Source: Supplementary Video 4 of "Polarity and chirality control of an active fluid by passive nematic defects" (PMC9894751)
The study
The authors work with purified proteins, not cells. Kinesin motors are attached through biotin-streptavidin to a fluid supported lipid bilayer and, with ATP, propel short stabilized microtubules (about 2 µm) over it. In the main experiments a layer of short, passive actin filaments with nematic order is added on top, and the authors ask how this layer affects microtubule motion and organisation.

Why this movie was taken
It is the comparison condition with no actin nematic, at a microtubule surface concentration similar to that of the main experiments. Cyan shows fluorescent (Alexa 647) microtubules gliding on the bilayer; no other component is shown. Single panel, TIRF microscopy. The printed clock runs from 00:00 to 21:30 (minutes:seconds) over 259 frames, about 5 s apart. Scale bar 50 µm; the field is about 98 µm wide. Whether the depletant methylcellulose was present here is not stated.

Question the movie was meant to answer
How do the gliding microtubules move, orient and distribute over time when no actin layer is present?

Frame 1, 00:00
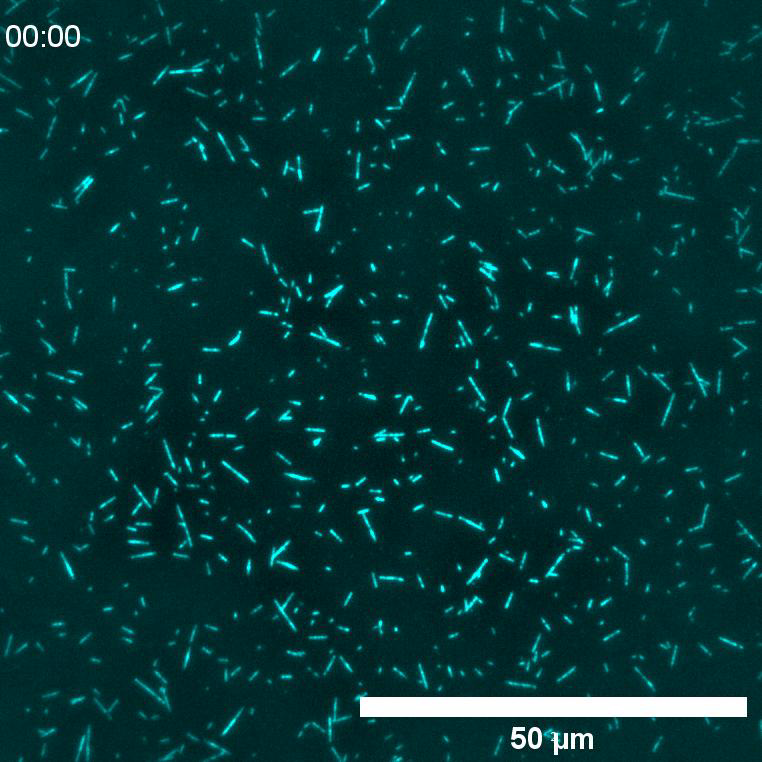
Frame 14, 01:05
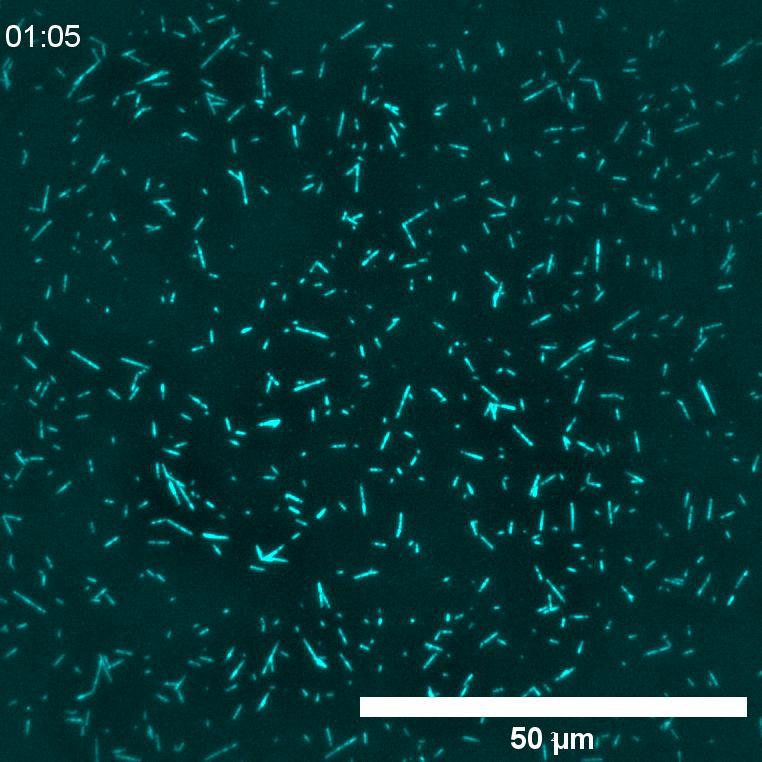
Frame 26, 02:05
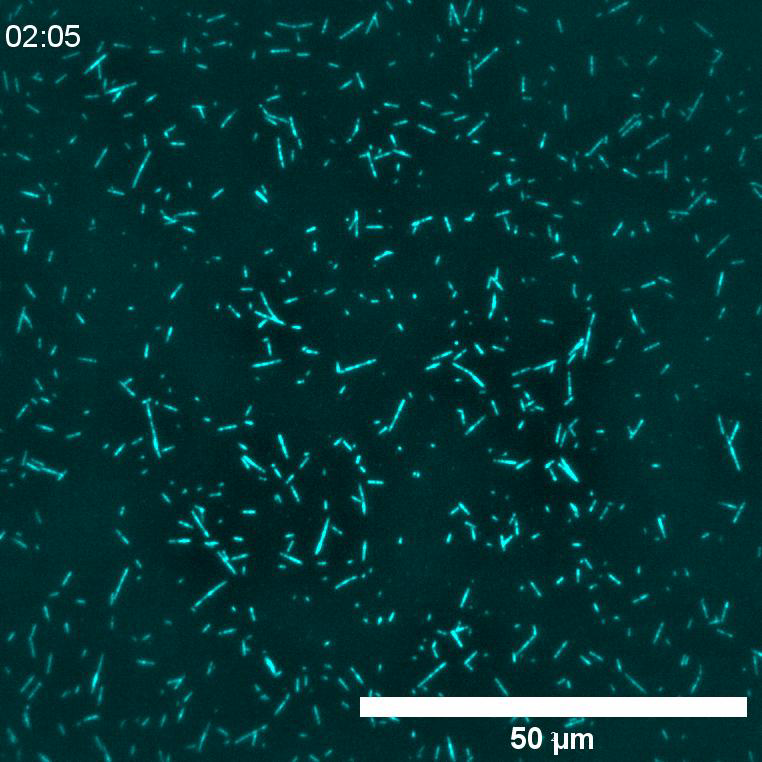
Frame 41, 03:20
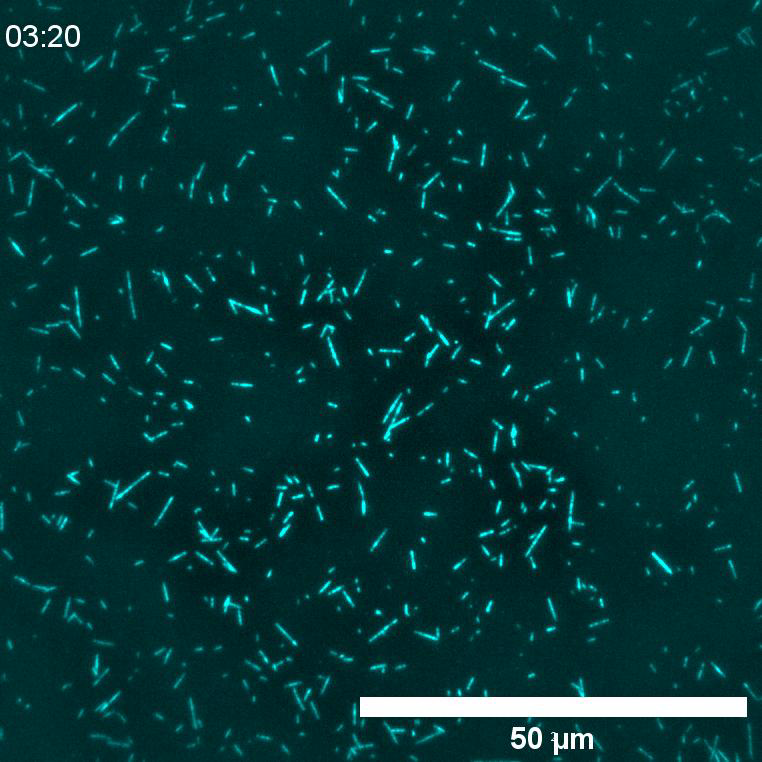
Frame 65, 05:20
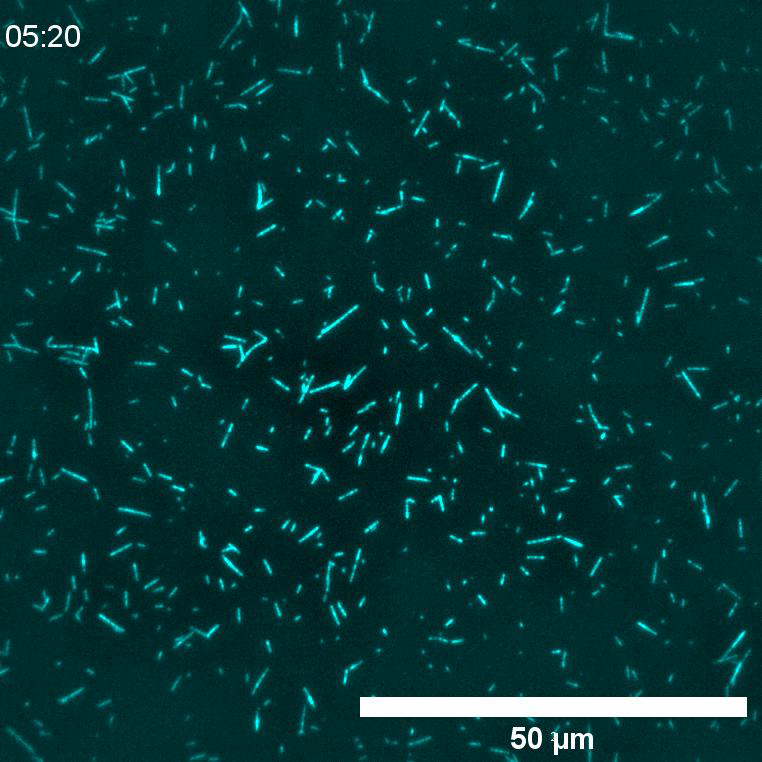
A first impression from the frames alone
Gliding speeds up about threefold during the movie, and one filament doubles its own speed. Measured in the notes: the median trackable rod of 2.6 to 5 µm goes from about 0.09 µm/s in the first minutes to about 0.22 by 06:35 and 0.3 late. One long rod goes from about 0.21 to 0.45 µm/s, so loss of slow filaments alone cannot explain the rise. A constant-ATP control would be expected to stay steady. Inference: diffusing lipid-anchored motors may accumulate under filaments until slip falls; fewer filaments may share a finite motor pool; the sample may warm; or weak sticking may fade. If speed depends on filament number, the actin and no-actin conditions must be compared at equal times as well as equal starting density.

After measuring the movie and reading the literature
Microtubule gliding speeds up, then levels off
In the one movie without actin, the microtubules as a population begin slow and often stopped, then over roughly seven minutes stop less and glide faster until they level off; the cause was not tested, and single filaments could not be followed long enough to show it.

What could not be shown comes first. The cause was not tested: temperature, ATP, motors and time since ATP addition are unknown, and there is only one movie without actin. Nor is it shown that single filaments accelerate: among 297 tracks of at least ten links, 148 were faster in their second half. The first reader's rod was not recovered as one track, and ordinary rods swing between zero and 0.5 µm/s within tens of seconds, so its doubling proves little.

What is seen is a population change in 1 of 1 no-actin movie. Median track speed rises from 0.099 µm/s (95% CI 0.085-0.110, 214 tracks) to 0.264 (0.251-0.286, 335 tracks). It rises in 3 of 3 length classes and 9 of 9 field tiles. Chance links are about 1% or less, drift is small, and a link-free correlation agrees.

The rise saturates, with time constants of 352-569 s, and has two parts: the nearly stopped fraction falls from 0.29 to 0.14, and running speed rises from about 0.22 to 0.34 µm/s. Pause entry halves; pause exit shows no trend. "Threefold" fits the median of 2.6-5 µm rods; the mean doubles and the top percentile gains about 30%.

Fast rods become more numerous per frame while total objects fall, so loss of slow rods alone is not enough, though exchange with rods from outside remains possible. Local filament number explains little once time is fixed, except in the first 43 frames, where crowded rods are slower. With 1,800 motors per µm², motor shortage or minutes-long recruitment seems unlikely (inference).

I favour start-up settling: fading adhesion, perhaps with slow ATP arrival, plus warming. Imaging began immediately after the ATP mix, at room temperature. On glass, a rise over the first 500 s was attributed to the slide equilibrating with the objective (PMC3108588). Against this, 0 of 4 actin panels show a rise, which actin drag might mask, and a bilayer study saw no time dependence of speed at steady state.

In the text, Figs 1-2 and supplement pages I viewed, the source gives no speed for this condition and no speed against time across a movie. Its claim about pattern is untouched. What is left as new is small: this control is not stationary for its first seven to ten minutes, so speed comparisons should start after it levels off.

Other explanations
1. Fewer filaments sharing a finite motor pool: about 4%. Against: regression -0.0017 µm/s per neighbour versus +0.141 for time, so losing about 2.7 neighbours predicts about 0.005 µm/s. For: in the first 43 frames only, the most crowded third is slower (0.099 versus 0.167; slope -0.0082 per neighbour). The paper estimates 1,800 motors/µm², far more than these filaments can hold (inference).
2. Slow diffusive accumulation of motors reducing slip: about 8%. For: speed rises with membrane motor density in earlier work cited in a check. Against: at that density capture should saturate in about a second (inference; mobile active fraction untested). A bilayer assay reports no time dependence of speed, measured at steady state.
3. Warming as main cause: about 30% (counted in the settling class). For: time constant and precedent. Against: a 50-60% rise in running speed needs several degrees, and need not halve pause entry (inference).
4. Turnover or selective loss of slow rods, or selection by tracking: about 12%. For: slow rods fall from 21 to 8 per frame and tracks show no net acceleration. Against: movers rise 40 to 49 and fast rods 10 to 28 per frame. Exchange with rods from outside the field is not excluded.
5. Light-driven release: about 4%. For: centre faster early (0.175 versus 0.106 at the edge). Against: 3x3 map not centre-symmetric, no consistent brightness effect at fixed radius.
6. Drift or irregular frame interval: about 2%. Drift is excluded; the true interval cannot be checked.

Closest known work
PMC3108588 (opened, passages read), nearest: kinesin gliding on casein-coated glass. Same: speed rises over the first ~500 s, attributed to the slide equilibrating with the objective, and early data dropped; pausing noted. Differs: glass, heated objective, and in the passages read no split into pausing and running.
PMC6610617 (opened, passages read): kinesin on a lipid bilayer. Same system type; motors gather without ATP and leave in seconds when ATP arrives; about 0.30 µm/s at 1 mM ATP, near the late speed here. Differs: reports no time dependence of gliding speed, recorded at steady state after 2 h. Grover et al. (motor density and slip) is known only through its description there; not found as an open paper.
PMC9894751 (source, opened): same movie, speed not analysed.
Left as new: in one bilayer movie, a saturating rise split into fewer pause entries and faster runs.

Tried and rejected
- Individual acceleration: 148 of 297 tracks sped up; not shown. Slopes inconclusive.
- Fixed pause sites: 38 coincident pauses more than 40 frames apart against about 28 expected; weak, not claimed.
- Density dependence: only in the first 43 frames.
- Pause change alone or speed change alone: predict mean 0.156-0.186 or 0.172-0.228, against 0.273 observed.
- One-sided ATP or flow gradient: early 3x3 map is noisy, 0.064 to 0.164 µm/s, at most a weak left-top lag.
- First segmentation script gave no output, replaced in a check.

